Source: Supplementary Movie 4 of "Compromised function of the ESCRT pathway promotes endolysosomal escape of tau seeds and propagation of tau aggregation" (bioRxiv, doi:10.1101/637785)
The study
The authors use CRISPRi knockdown in HEK293T reporter cells to look for cellular factors that affect how added tau fibrils (seeds) make the cell's own tau aggregate.

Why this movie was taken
It is the control (non-targeting sgRNA) for comparison with CHMP6 knockdown cells. Live HEK-derived CRISPRi cells have endogenous LAMP1, a late endosome/lysosome marker, tagged with split mNeonGreen; they were treated with dye-labelled recombinant tau fibrils (AF647 in the legend, AF555 in the methods). The colours are not explained: green is probably LAMP1 and red probably the fibrils. Blue is uncertain: it may be a cytosolic tau reporter (K18-mScarlet-I) or BFP from the CRISPRi/sgRNA constructs. Single panel, automated time-lapse; the clock runs from 00:00 to 47:45 h:min, about 15 min per frame (calculated from 192 frames). Time zero is the start of fibril treatment and imaging. Scale bar 20 µm.

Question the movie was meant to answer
Where are the added tau fibrils relative to LAMP1-positive compartments over about 48 h, and does this change with time?

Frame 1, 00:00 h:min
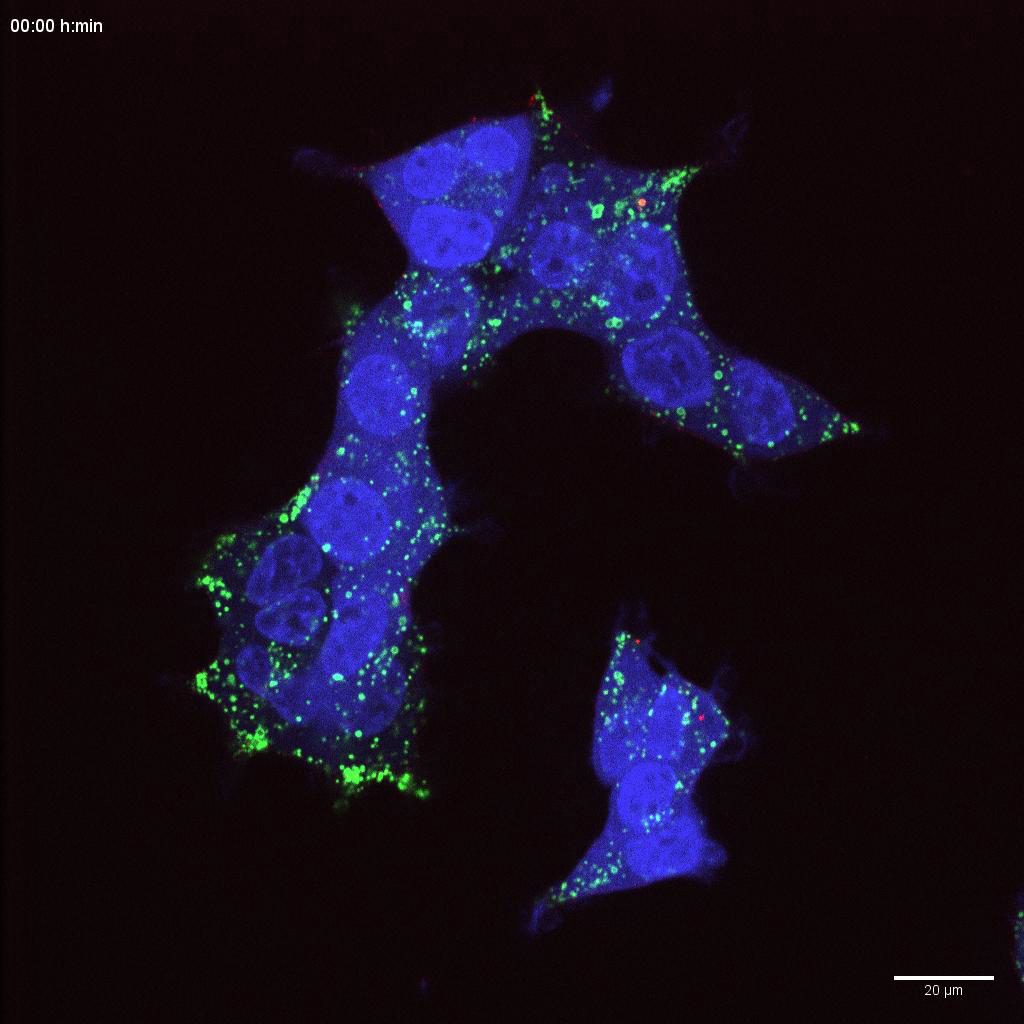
These HEK-derived cells are about to take up tau fibrils. In other work, tau aggregates bind cell-surface heparan sulfate proteoglycans and enter by endocytosis [PMC11710292], then travel through early and late endosomes to lysosomes, where acid hydrolases may degrade them. Seeds that escape across the endolysosomal membrane can template aggregation of cytosolic tau. This control, with its CRISPRi machinery aimed at no gene, tests how far fibrils follow the LAMP1 route and whether they stay there.

At the start, the cells sit in two small adherent groups, and their endolysosomal system looks well populated. LAMP1 marks many separate puncta through the cytoplasm, with dense clusters at several cell tips. The larger organelles appear as rings, as expected for a protein of the limiting membrane around an unlabelled lumen. The brightly third-labelled top of the larger group, where two nuclei are in view, has only faint, small LAMP1 puncta, perhaps because tagging varies between cells.

Fibril signal is scarce: faint specks lie along some cell margins, probably surface-bound, and a few brighter spots lie within or against cells. One sits among LAMP1 organelles and may overlap them, but a single plane cannot prove it is inside. The uncertain third label is diffuse through cytoplasm and nucleus, stronger in nuclei but weak in nucleolus-like patches. It shows no obvious inclusions, but would report on tau only if it is the tau reporter.

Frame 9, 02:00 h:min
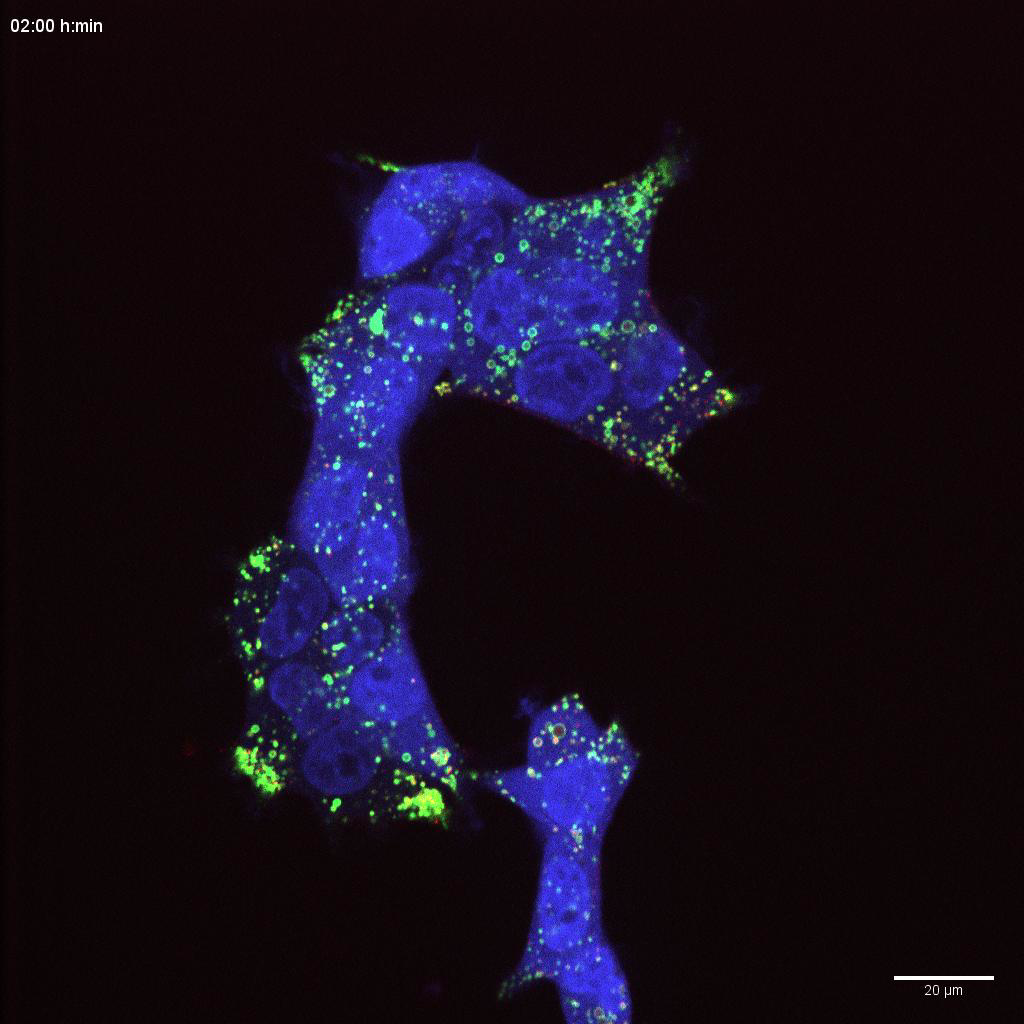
The cells are internalising tau fibrils and delivering them to LAMP1-positive organelles. A few LAMP1 rings already enclosed fibril signal within the first hour. Overlap spread mainly between about 01:15 and 02:00, especially at the outer tips of both groups, where fibril signal now coincides with clustered LAMP1 organelles. Almost all detected fibril signal now lies on or beside LAMP1 (about 95%, against 30% expected by chance), yet only about a fifth of the LAMP1 area carries it, so most organelles are still unloaded. The most convincing cases are larger rings in the smaller group, with LAMP1 on the limiting membrane and fibril signal in the lumen. Crowded clusters are weaker evidence, because neighbouring organelles can blur together.

This timing fits endocytosed cargo, which in other cells reaches late endosomes and lysosomes within an hour or two, probably by endosome maturation and fusion. Fibrils also remain along some cell margins, so uptake is probably continuing. Cells differ in load, perhaps because surface binding differs.

The third label remains diffuse without clear inclusions, so there is no visible sign of seeded aggregation yet, if it reports tau. The groups are also motile, and the smaller one has extended a process toward the larger.

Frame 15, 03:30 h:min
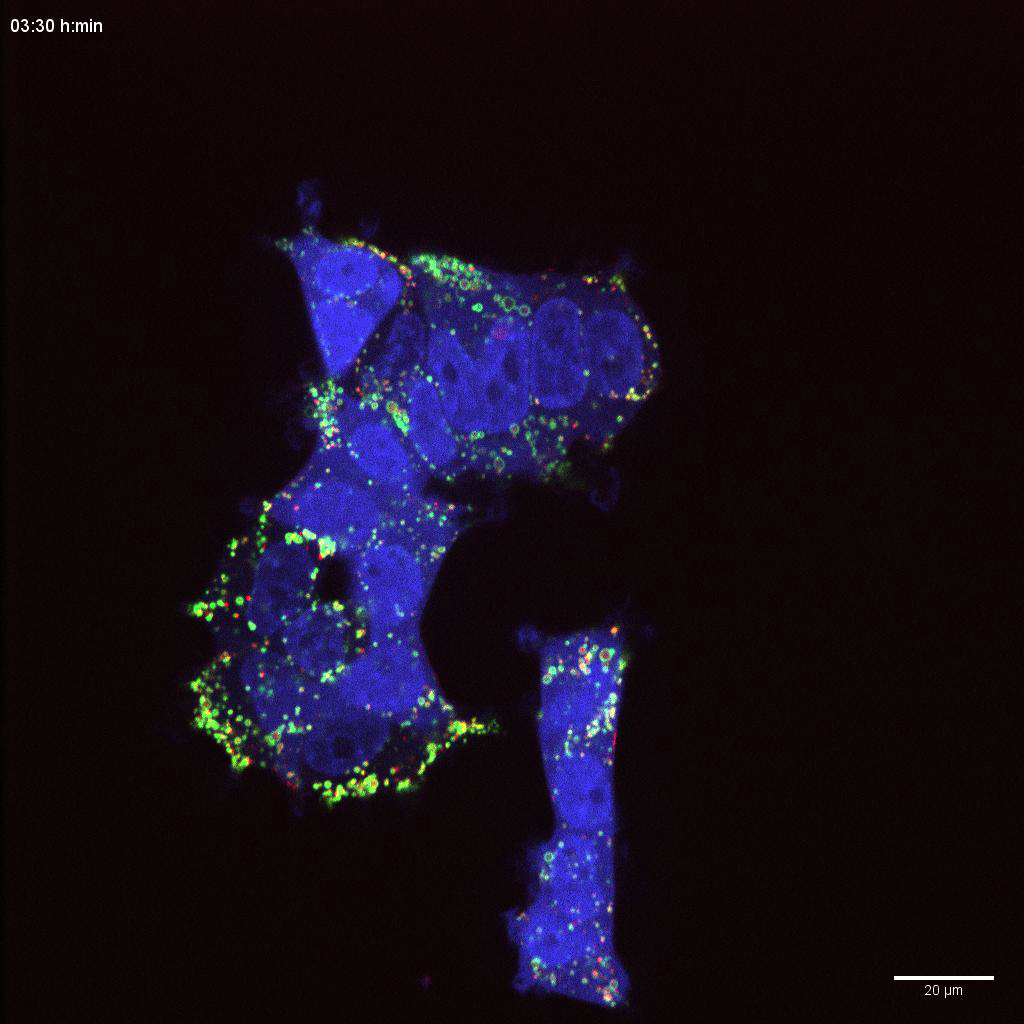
The cells keep loading tau fibrils into LAMP1-positive organelles, but the load is uneven. In the outermost cell of the larger group's upper arm, many puncta along the free edge now carry strong fibril signal, built up mainly from about 02:30. Just beside it, many LAMP1 rings still look empty. Organelles probably fill according to how recently they met incoming endosomes, and cells differ in uptake. In the smaller group, several rings near the upper end hold fibril signal in the lumen.

Some fibril spots show no clear LAMP1. They may be surface-bound or in early endosomes, which lack much LAMP1; escape into cytosol cannot be inferred from this.

LAMP1 organelles are also being repositioned: the cluster at one upper tip spread along the adjoining margin as that protrusion retracted, suggesting transport coupled to cell-shape change. The smaller group withdrew its process within about 30 minutes. The third label still shows no clear inclusions.

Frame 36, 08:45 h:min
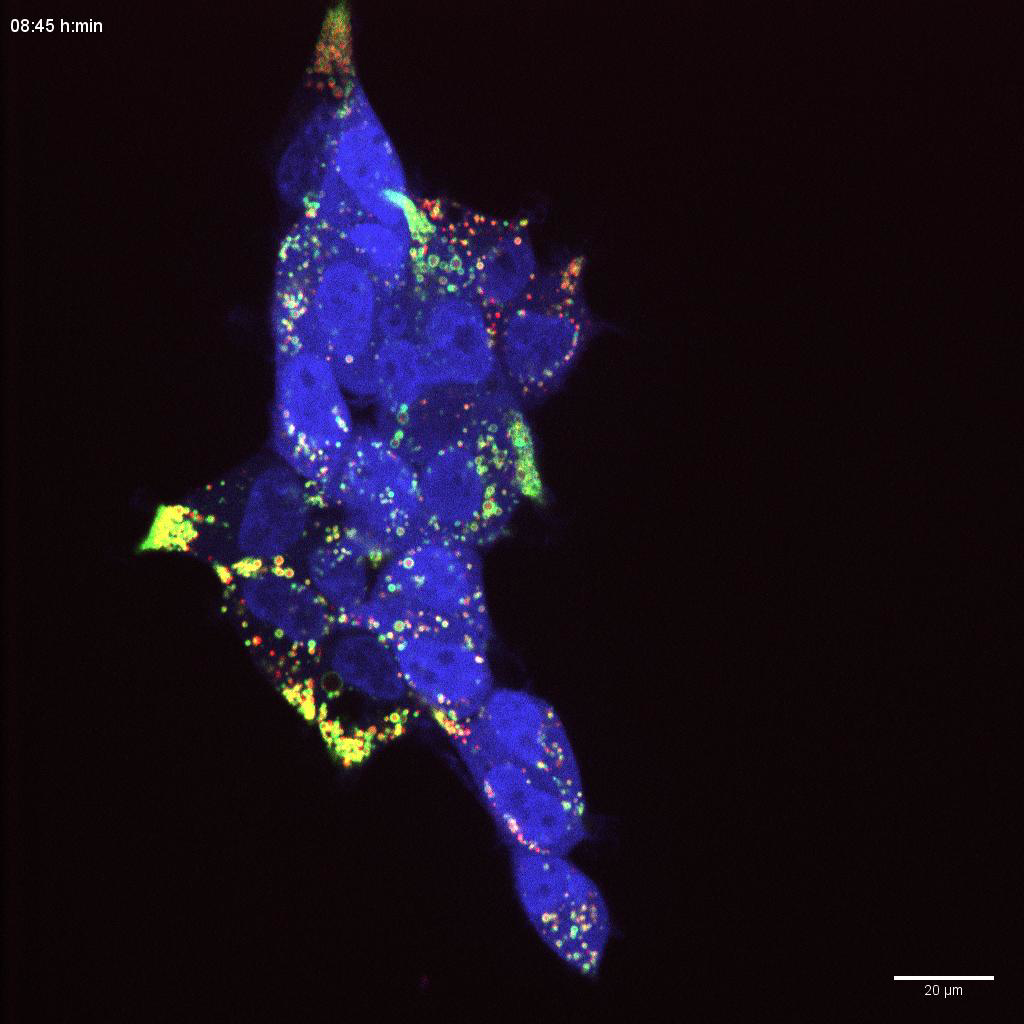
The cells are concentrating fibril-loaded organelles at their outer corners while fibril load rises in most of them. In the larger group's lower-left cells, LAMP1 organelles that lined the free margins had packed into one tip by 04:30, and dense clusters now fill several corners, with strong LAMP1 and fibril overlap. In other cells, kinesin drives such outward lysosome transport, so these organelles are probably being carried into protrusions; thin cytoplasm away from nuclei could also favour crowding.

Loading is still uneven. LAMP1 clusters at the upper group's right edge and near its top remain comparatively fibril-poor, whereas organelles in the extended top protrusion carry much fibril signal with weaker LAMP1, perhaps reflecting low tagging there.

The smaller group touched the larger one by 04:30, and the two now form a continuous chain. Its cells contain more fibril puncta, many within or beside LAMP1 rings, so retention in this route looks sustained. The third label still shows no clear inclusions.

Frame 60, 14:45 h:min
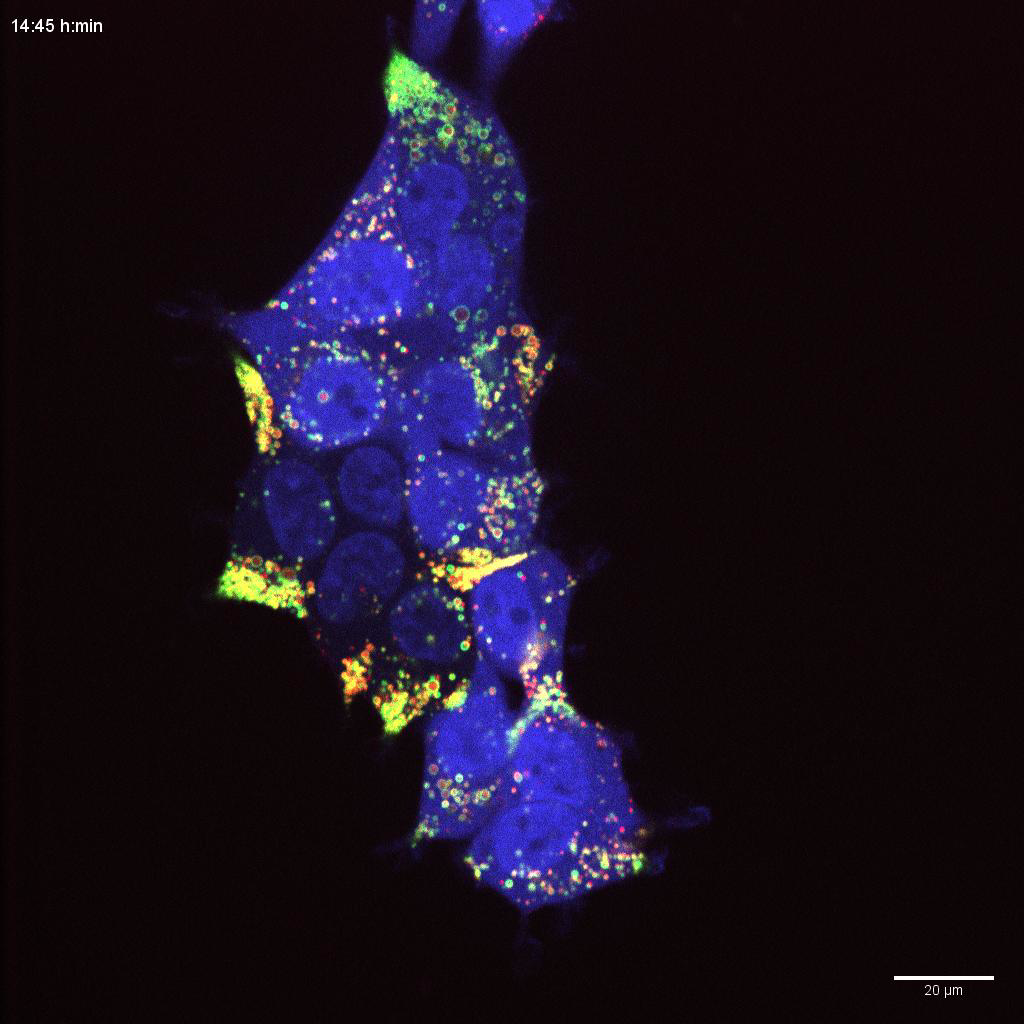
The cells are still holding tau fibrils in LAMP1-positive organelles while moving those organelles as they change shape. In the cells with little third label, the packed clusters spread along the free margins, most clearly around 12:45, then regrouped at corners. By 13:45 a dense cluster also lay against a neighbouring cell, and it is now wedge-shaped, so crowding is not limited to free edges. Organelles probably follow microtubule tracks into whichever narrow extensions the cells form, though tight packing into thin cytoplasm would look similar.

Loading is levelling off: the share of LAMP1 area carrying fibril has moved only from about 58% to 62% since 08:45. Some fibril-poor organelles are still filling. In the uppermost cell of the main group, several large LAMP1 rings have enclosed fibril signal since about 10:45, while the tip cluster remains mostly LAMP1. New uptake or fusion with loaded organelles could explain this.

The fibril-rich top protrusion left the field as its cells migrated away. The lower chain lost contact more than once, for example at 09:15 and 13:30, then rejoined and compacted. The third label still shows no clear inclusions.

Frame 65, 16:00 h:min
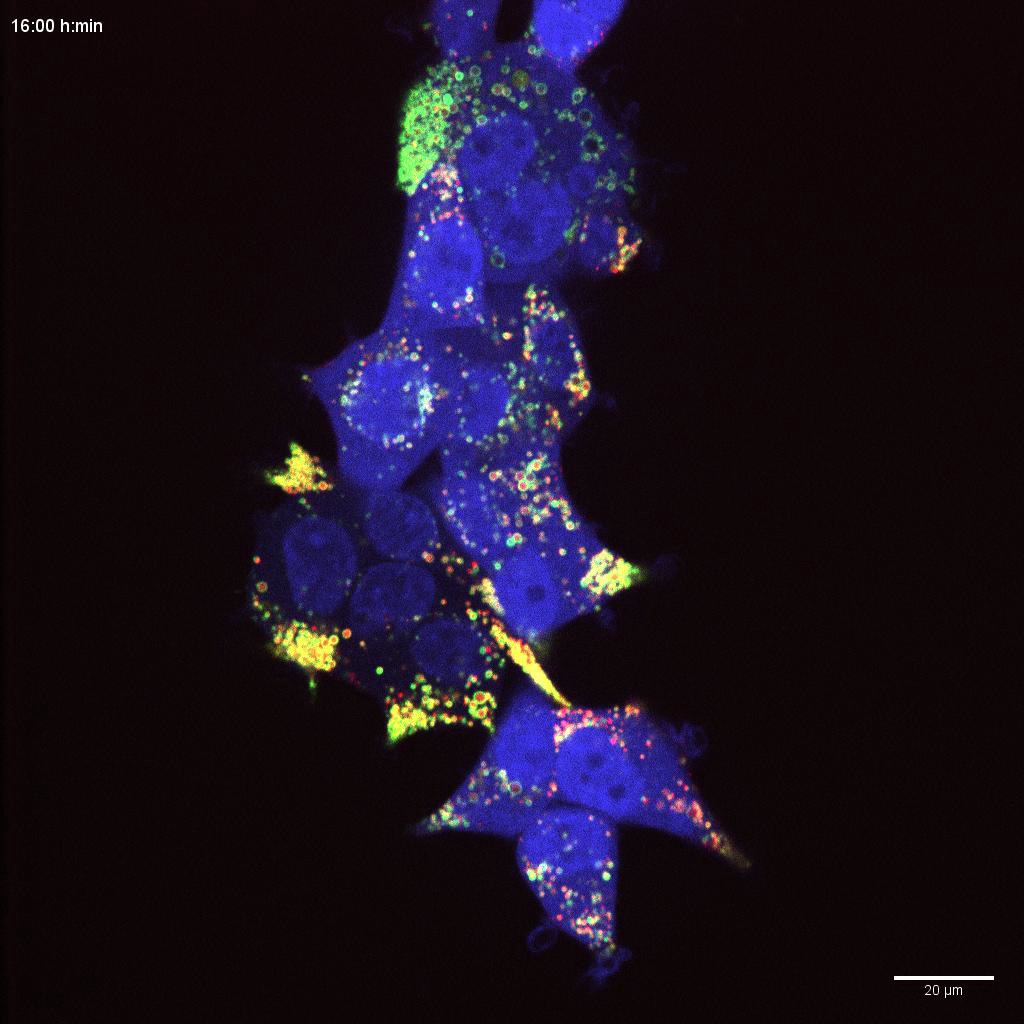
The cells are still rapidly redistributing fibril-loaded LAMP1 organelles as protrusions form and withdraw. On the main group's free right side, a new protrusion held a small loaded cluster by 15:00, was packed with it through 15:45, and had shortened by 16:00, when individual rings could be seen again. Filling within minutes is feasible for microtubule-motor transport, although cytoplasmic flow could contribute. A streak of organelles along the neighbouring cell border briefly pointed toward this tip, so they may come from the adjoining cell with little third label.

That cell's former wedge now fills a narrow process reaching the lower group. The lower group's own fibril-rich bridge withdrew by 15:45, leaving its organelles gathered at that cell's near edge. Many there show fibril signal with little LAMP1, perhaps because of low tagging or pre-lysosomal compartments.

The top cell's cluster spread down its margin yet remains fibril-poor, so mixing between organelles is incomplete. The third label remains diffuse without clear inclusions.

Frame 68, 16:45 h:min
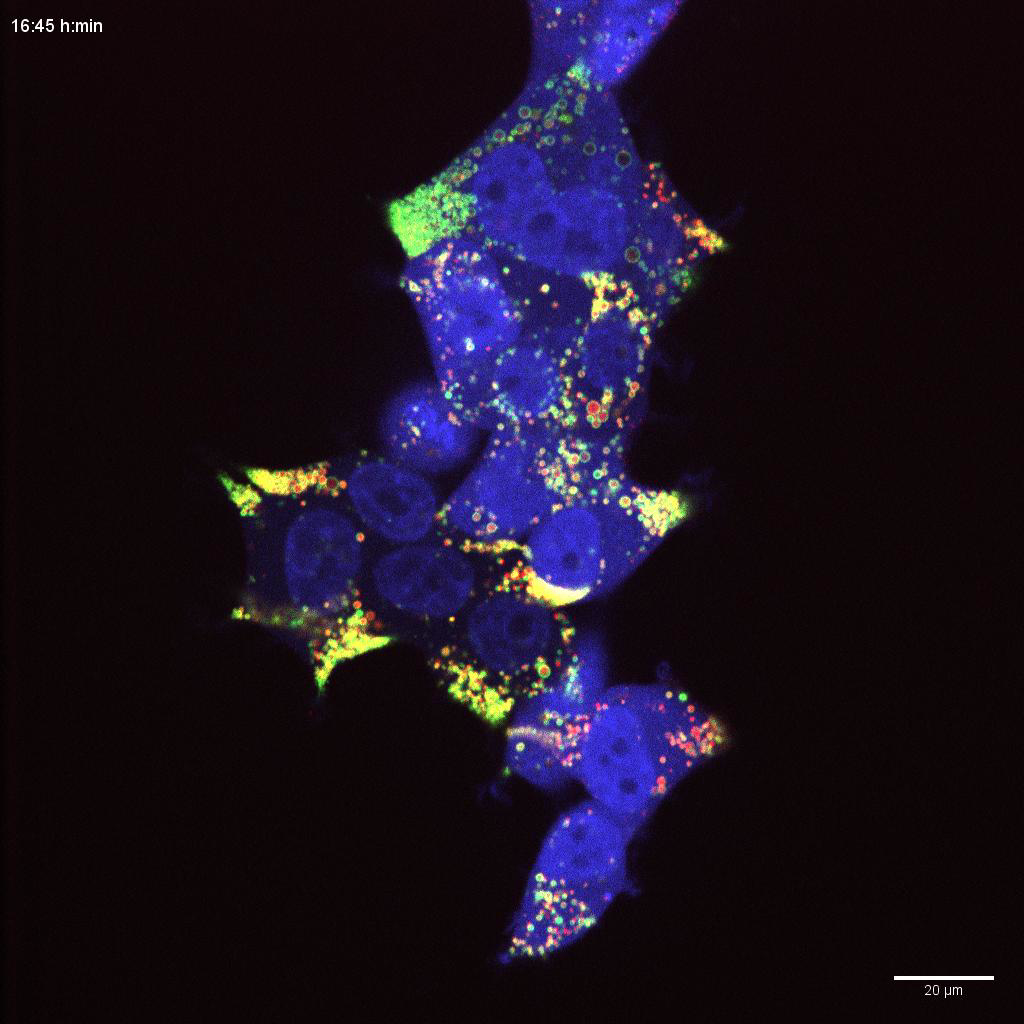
The cells keep their fibrils in LAMP1-positive organelles even as whole clusters move with changing cell edges. The packed process that reached the lower group withdrew within 15 minutes, gathering its organelles into a compact cluster. The cluster then stretched toward the adjacent chain cell and now forms a dense crescent beneath that cell's nucleus. This probably marks an extension pressed against the neighbour, so it need not mean organelle transfer. Retraction carrying the contents along would explain such speed, with motor transport perhaps adding to it.

The top cell's LAMP1 cluster followed a brief pointed extension and regrouped at the corner, still comparatively fibril-poor, while loaded organelles fill the tip on the opposite side. In the right arm, a few enlarged organelles now hold strong fibril signal, consistent with accumulation or fusion.

One cell on the left side of the main group rounded up by 16:30 and has probably entered mitosis with loaded puncta aboard. Its third label, patchy at 16:30, now forms a bright bar like aligned chromosomes, which fits condensed chromatin better than a tau inclusion; no inclusion is clear elsewhere.

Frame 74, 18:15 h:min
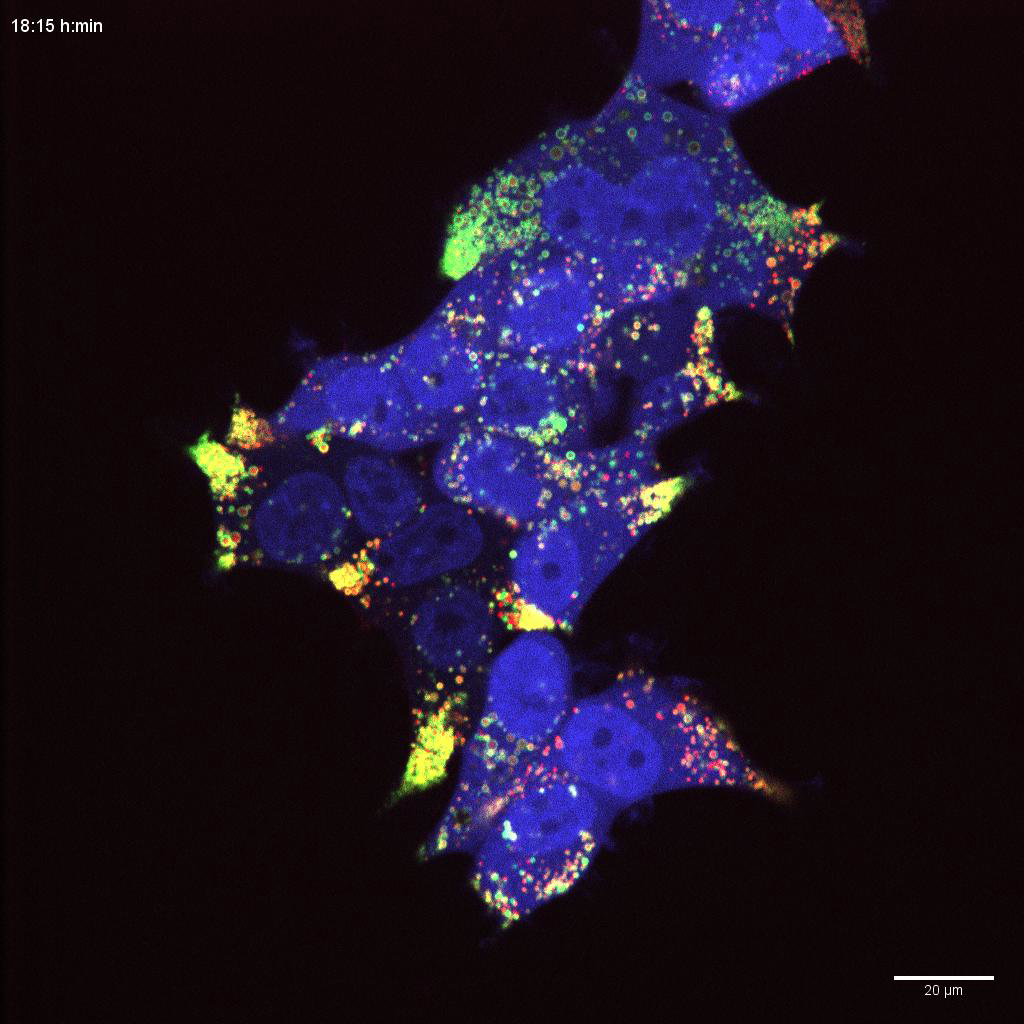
The cells are holding fibril-loaded LAMP1 organelles in cohesive clusters that shift along cell borders without visibly dispersing into neighbours. In the cells with little third label, the crescent compacted by 17:30, slid along the neighbour's nucleus by 18:00 and returned to the lower corner by 18:15. This supports movement inside an extension rather than organelle transfer. Another loaded cluster has filled a tapered process since about 17:00, so some protrusions are longer-lived.

In the top cell, fibril-poor LAMP1 rings have spread inward from the left cluster, and more now lie beside the loaded tip opposite. The two populations remain distinct, either because exchange is slow or because a cell border separates them.

The rounded cell on the left side lost its chromosome-like bar by 17:00. Two small dim bodies lay in its place at 17:30, and a spread cell with an interphase-like nucleus was there by 18:00. This fits completed mitosis and argues against detachment, although two daughters cannot be followed with certainty. Small spots in the lowest cell carry LAMP1, fibril and third-label signal together, but overlap with bright cytoplasm could explain this, so no inclusion is established.

